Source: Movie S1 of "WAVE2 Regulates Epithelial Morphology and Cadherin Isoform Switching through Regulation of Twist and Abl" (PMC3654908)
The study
The authors use shRNA to knock down WAVE2, a regulator of branched actin and lamellipodia, in the human mammary epithelial line MCF10A, and examine the effect on the 3D structures (acini) the cells form in Matrigel.

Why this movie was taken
It is the control, without WAVE2 knockdown, for comparison with two knockdown lines filmed the same way. The acini were grown from single cells on growth factor reduced Matrigel. Single-panel phase contrast, 10X objective, 37°C, no fluorescent marker; grey levels are optical contrast only. Imaging began at day 4.5 of culture and ran to about day 7. The paper states one image every 30 min, but also gives the duration as 2.5 days or 63 h; the file's 85 frames would fit 63 h at about 45 min per frame, so the exact interval is unsure. No clock or scale bar is visible in the first and last frames; the scale is not given in the text.

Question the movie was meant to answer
How do the size and shape of individual control acini change over this period, and how do neighbouring acini behave relative to each other?

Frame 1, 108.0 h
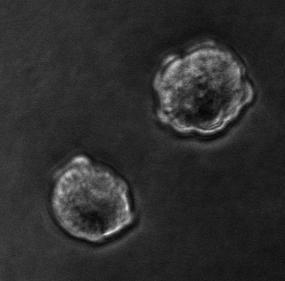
Each of these two bodies is an acinus, a ball of MCF10A mammary epithelial cells that grew from a single founder on laminin-rich Matrigel. In such cultures, E-cadherin junctions bind the cells together while integrins on the outer cells grip the matrix. Proliferation enlarges the ball; over later days the outer cells typically polarise and stop dividing, and inner cells die to hollow a lumen. WAVE2, intact here, acts downstream of Rac to drive Arp2/3 actin branching, which builds lamellipodia and can also support cell-cell junctions. This control therefore sets the baseline for how acini grow, hold their shape and treat a neighbour when that machinery works.

At day 4.5 both acini are already compact and multicellular, and they remain separate, with a matrix gap of about two-thirds of an acinus diameter and no visible cell bridge. The larger one has a scalloped rim, where individual peripheral cells probably bulge outward between their junctions; the smaller is smoother, with one prominent bulge. These bulges could be rounded dividing cells, protrusions or loosely attached cells, and one frame cannot distinguish them. The dark interiors do not establish a lumen, since phase contrast shades thick tissue. Neither acinus sends a long invasive strand into the matrix.

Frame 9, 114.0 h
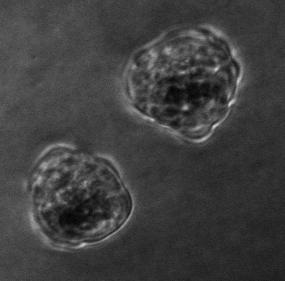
The outer cells of both acini are remodelling their surfaces and positions, while each acinus holds together as one cohesive ball. By 114 h the larger acinus has gone from roughly round to angular, with a flattened side facing its neighbour and blunt corners at either end. Peripheral cells are probably pushing out at the corners and pulling flat between them, using WAVE2/Arp2/3 protrusion together with junctional contractility. The smaller acinus loses its single prominent bulge; broad cell caps now meet at a shallow notch that persists for hours, so this is probably a boundary between outer cells.

Both acini appear about 10–25% wider, depending on where the rim is drawn in the first, defocused frame, and most of the gain comes within the first two to three hours. Taken literally, that would add roughly half or more to their volume, faster than division alone could manage. The edge contrast inverts at the same time, so focus may explain part of it; spreading or swelling could contribute. The gap narrows mainly because the rims are wider: centre-to-centre distance changes by only 1–3%, so the acini have neither touched nor clearly approached. Internal texture reshuffles, but neither rotation nor a lumen can be established.

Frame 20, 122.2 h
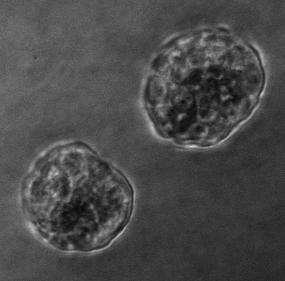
The larger acinus shifts bodily through its surroundings while the smaller one stays put. It travels about an eighth of its diameter, but mostly sideways, so the centres separate by only about half that distance (some 6% more than at 114 h). A speck in the matrix moves far less, so this is real displacement, not a retreat aimed away from the neighbour. Its outer cells probably crawl on the Matrigel through integrin adhesions and WAVE2/Arp2/3 protrusions while junctions keep the ball together; a yielding matrix could contribute. In other work MCF10A acini also rotate, but the internal pattern changes so much between images that I can follow no cell around.

The flattened side I described was brief: the acinus rounds up within about 1.5 h, elongates near 120–121 h, then becomes compact again, as expected if protrusion and cortical tension keep rebalancing. The smaller acinus's deep notch and caps come and go. At 121.5 h one of its outer cells throws out a small rounded bud beside a notch in the rim; both are gone by 122.2 h, so this was probably a bleb or a short-lived protrusion, not an invading cell.

Diameters rise by about 6–8%, compatible with slow proliferation, though no division is resolved. The gap does not close, so these neighbours show no attraction yet.

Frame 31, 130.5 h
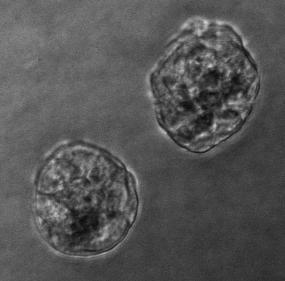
The larger acinus is reshaping rather than growing. Its long axis lies roughly crosswise until 126 h, then is replaced within about 1.5 h by a nearly perpendicular one, leaving by 130.5 h a tapered, angular body about 10% narrower and longer. It passes through an almost round outline on the way, and its projected area falls by about 6–7%, so cells have probably rearranged or the ball has tilted; bright clefts between elongated, cell-like domains from 126 to 129 h fit sliding neighbours, but I cannot track one cell well enough to choose. At 124.5 h an outer cell puts out a rounded bud about a fifth of the acinus wide, on a flank away from the neighbour; by 125.2 h it has shrunk to a step, probably a bleb or a rounded cell drawn back in. Later a cap of outer cells builds at the far end and is ragged by 130.5 h.

In the smaller acinus a deep cleft opens on the neighbour-facing side at 123.8–124.5 h. A bulge replaces it near 125 h, and a crescent-shaped outer cell probably remains there, flattened against the rim. The ball itself does not move toward its neighbour: its small displacement matches that of a speck in the matrix, so the whole field drifted.

The gap remains open, with no cell bridge. Neither projection enlarges, so the earlier small diameter gain was weak evidence of proliferation.

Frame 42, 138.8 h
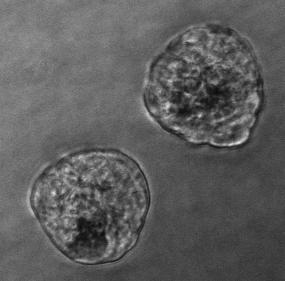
The smaller acinus broadens while the larger one changes from a tapered body to a rounder one and pushes out a new lobe. The smaller acinus widens fairly steadily by about 15% with its height nearly unchanged, so its projection grows about 8–10% and almost matches its neighbour's. Proliferation could contribute, but flattening, tilting or swelling would look similar, and I see no division. Its flank crescent merges into the rim, briefly returns near 135 h, then is lost, so it was probably a mobile cell margin or a view of overlapping cells.

The larger acinus loses its ragged cap by 132 h, suggesting that those cells were reabsorbed or turned out of view, not shed. Around 132.8–134 h its tapered end forms a blunt corner toward the neighbour and narrows the gap by roughly a third, the closest approach so far; the corner is then rounded off and the gap reopens without contact. From about 135.8 h a lobe rises on a flank not facing the neighbour; by 137.2 h a bright cleft and two notches bound it. One or a few outer cells are probably bulging while junctions hold them, with no invasive strand. Centre-to-centre distance changes by only 1–2%, so the brief approach came from a change of shape, not attraction between the acini.

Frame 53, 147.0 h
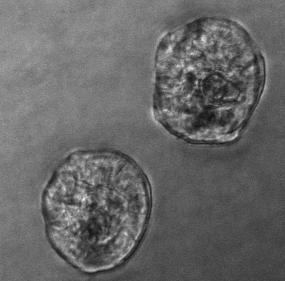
The acini are redistributing their cells within an almost fixed size, and both surfaces become smoother. The larger one takes its lobe back: the notches still bound it at 140.2 h, soften by about 142 h, and by 144 h give way to a smooth double-edged rim. Junctional adhesion and cortical tension probably drew those cells in, though turning out of view remains possible. By 147 h a thin crescent lies along the flank facing away from the neighbour, probably an outer cell spread flat over the ball.

The smaller acinus gradually withdraws one flank while its far pole tapers outward, becoming roughly 9% narrower and 6% longer. Its width gain has thus reversed, but most of its projected area gain remains, leaving modest growth possible.

From about 145 h the interiors begin to settle: features inside both acini start to reappear in place from one image to the next, where before the pattern was mostly replaced each time. Cells are therefore probably exchanging positions more slowly. Fine lines run inward from the smaller acinus's rim, and a rounded outline appears inside the larger one. These could be borders of an ordered outer layer and an enclosed cell or early cavity, but a focus shift could also expose them; neither proves a lumen. The gap persists, if anything slightly wider.

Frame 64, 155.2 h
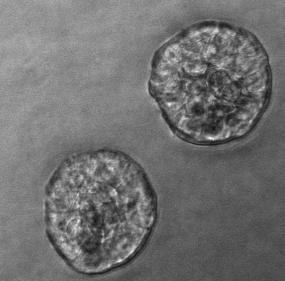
Both acini quieten: their cells now largely keep their places. Until about 144 h the internal pattern was mostly replaced between images, but by 151 h most of it carries over in both acini at once, and outline change and drift of the whole balls fall to roughly half to two-thirds of their earlier pace. Outer and inner cells have probably locked into stable contacts as junctions and basement membrane mature; in other MCF10A cultures apical polarity appears during the first 7 days, on a basement membrane laid down from day 1 (PMC4684506), but neither is marked here. A steadier focal plane could raise the internal persistence, but not by itself slow the rims and the balls.

The larger acinus rounds up, as expected if adhesion and cortical tension smooth a cohesive epithelium. It widens by about 5–10% by 151.5 h while shortening slightly, so its projection hardly changes. The flat outer-cell crescent shrinks to a step, then merges into the rim by about 153.8 h, with no cell seen leaving. A small bump sharpens on another flank from about 152 h, so the surface is not frozen. The rounded internal outline stays in place through most of this interval, and lines running inward probably mark borders of wedge-shaped outer cells. By 155.2 h two rounded profiles lie side by side near the centre, perhaps enclosed cells; no division, death or clear lumen is established.

The smaller acinus forms and softens a blunt corner on its neighbour-facing flank, with little net size change. The gap stays open and unbridged.

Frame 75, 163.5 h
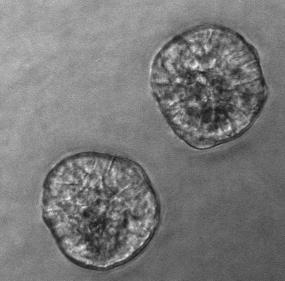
Outer cells in both acini now look more clearly arranged around a common centre, as expected of an epithelium ordering itself against its matrix. In the larger acinus, lines run inward from several flanks from about 159 h and persist. In the smaller one, sharp lines converge from the rim by 163.5 h. These are probably borders of wedge-shaped cells, strengthening that reading, although focus affects their visibility and polarity itself is unmarked. The interior stays settled: most of its pattern survives from one image to the next, so this order appears in cells that have stopped exchanging places quickly. The paired rounded profiles in the larger acinus fade by about 158 h, weakening my suggestion of stable enclosed cells; its shaded centre shows no clear lumen.

Growth is not visible. The larger acinus loses its earlier bump, narrows about 5%, loses about 8% of its projected area, mostly between 156 and 159 h, and builds a blunt, tapered pole from 159 h; compaction or a tilt could do this. The smaller becomes rounder, about 5% wider and 5% shorter, with its area unchanged. One flank notches at 159 h and carries a small bulge at 160.5 h, gone by 162 h, perhaps a bleb or a briefly rounded cell. The gap remains open, with no cell bridge.

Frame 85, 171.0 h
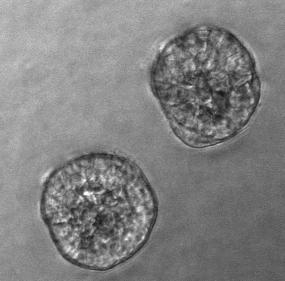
The surfaces of both acini become briefly active while their interiors stay settled. Granular tufts appear on the rim and are mostly reduced or gone within about 1–2 h. In the smaller acinus, one tuft appears on its outer flank at 165 h and another toward its neighbour at 168.8–170.2 h; the larger acinus carries one spanning about a third of its width at 168.0–168.8 h and a small one at 169.5 h. They could be clusters of blebs or ruffles, or fragments of dying cells pushed out of the epithelium: in other work, unstrained MCF10A spheroids contain occasional caspase-positive cells (PMC9465044). Nothing here marks death, and no whole cell is seen to divide, die or leave.

The larger acinus draws in a corner between 167.2 and 168.8 h, narrowing about 7%. By 171 h a rounded, cell-like profile behind a bright cleft occupies that flank. The smaller acinus keeps its size, so their projections are now about equal.

The inward lines weaken slightly in the smaller acinus after 169 h but stay visible in parts of both, so there is no clear loss of the radial order I described. No clear lumen appears. The acini end cohesive and separate, with no invasive strand or cell bridge.

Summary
Each acinus behaves as a cohesive epithelial ball that is restless at first and then settles. E-cadherin junctions, cortical tension, integrin grip and WAVE2/Arp2/3 protrusion probably share this work, though none is labelled. At 108 h both acini are compact and scalloped or bulged. They appear to widen 10–25% within two to three hours, partly an effect of focus. From 114 to 122 h the larger shifts by about an eighth of its diameter, mostly sideways. Outer cells throw out short-lived buds at 121.5 h (smaller) and 124.5 h (larger). The larger then elongates along a new axis (126–129 h), points a blunt corner at its neighbour (near 133.5 h), pushes out a lobe (135.8–140 h) and reabsorbs it by 144 h. The smaller broadens by 138.8 h and nearly matches it. Between about 145 and 151 h both interiors quieten and cells largely keep their places. Lines running inward, probably borders of wedge-shaped outer cells, become clearer from about 153–159 h and largely persist. Granular tufts break out at 165–170 h, and the larger acinus ends narrower. I saw no resolved division, clear lumen or invasive strand.

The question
The movie answers partly. Control acini stay rounded and compact, with bulges, corners and lobes that form and are taken back (138.8, 155.2, 171 h). Size is less clear: both projections exceed their 108 h values, but much of the rise comes early, when focus also changes. From 122 to 171 h the smaller projection gains only about 4–6% and the larger loses about 15%, so steady growth is not shown. The neighbours stay separate. The gap narrows early through wider rims and is smallest near 133.5 h, when the larger acinus points a corner across it; it then reopens. Centre-to-centre distance stays within about 10% of its start and ends about 6% greater, so I see no attraction. Two acini and no knockdown in this movie cannot show what WAVE2 contributes or exclude interaction at shorter distances.

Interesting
1. The interiors settle in both acini together, between about 145 and 151 h. Before this almost nothing inside persists from image to image; afterwards most of it does, and rim and whole-ball movements also slow. Maturing junctions, polarity or basement membrane could lock cells in place. A steadier focal plane is the main alternative for the interiors, but the slower rims argue against it as the whole cause, and the companion knockdown movies show no comparable settling. I am confident of the slowing, not of its cause. Live nuclear and E-cadherin labels at 5–10 min intervals would track cells and test for earlier rotation; laminin-332 and GM130 staining at 140, 150 and 160 h would test polarity.

2. Both acini widen together in the first two to three hours. Swelling or spreading after a change in temperature or medium could explain it, but so could focus; I am unsure that it is biological. Confocal z-stacks of membrane-labelled acini from the start of imaging would give true volume.

3. Tufts appear on both acini at 165–170 h, as the larger draws in a corner. The tufts are clear; blebbing, ruffling or fragments of dying cells is a guess, as is a shared trigger such as late stress or phototoxicity. Live actin and caspase reporters, a myosin inhibitor and lower light doses would separate these.

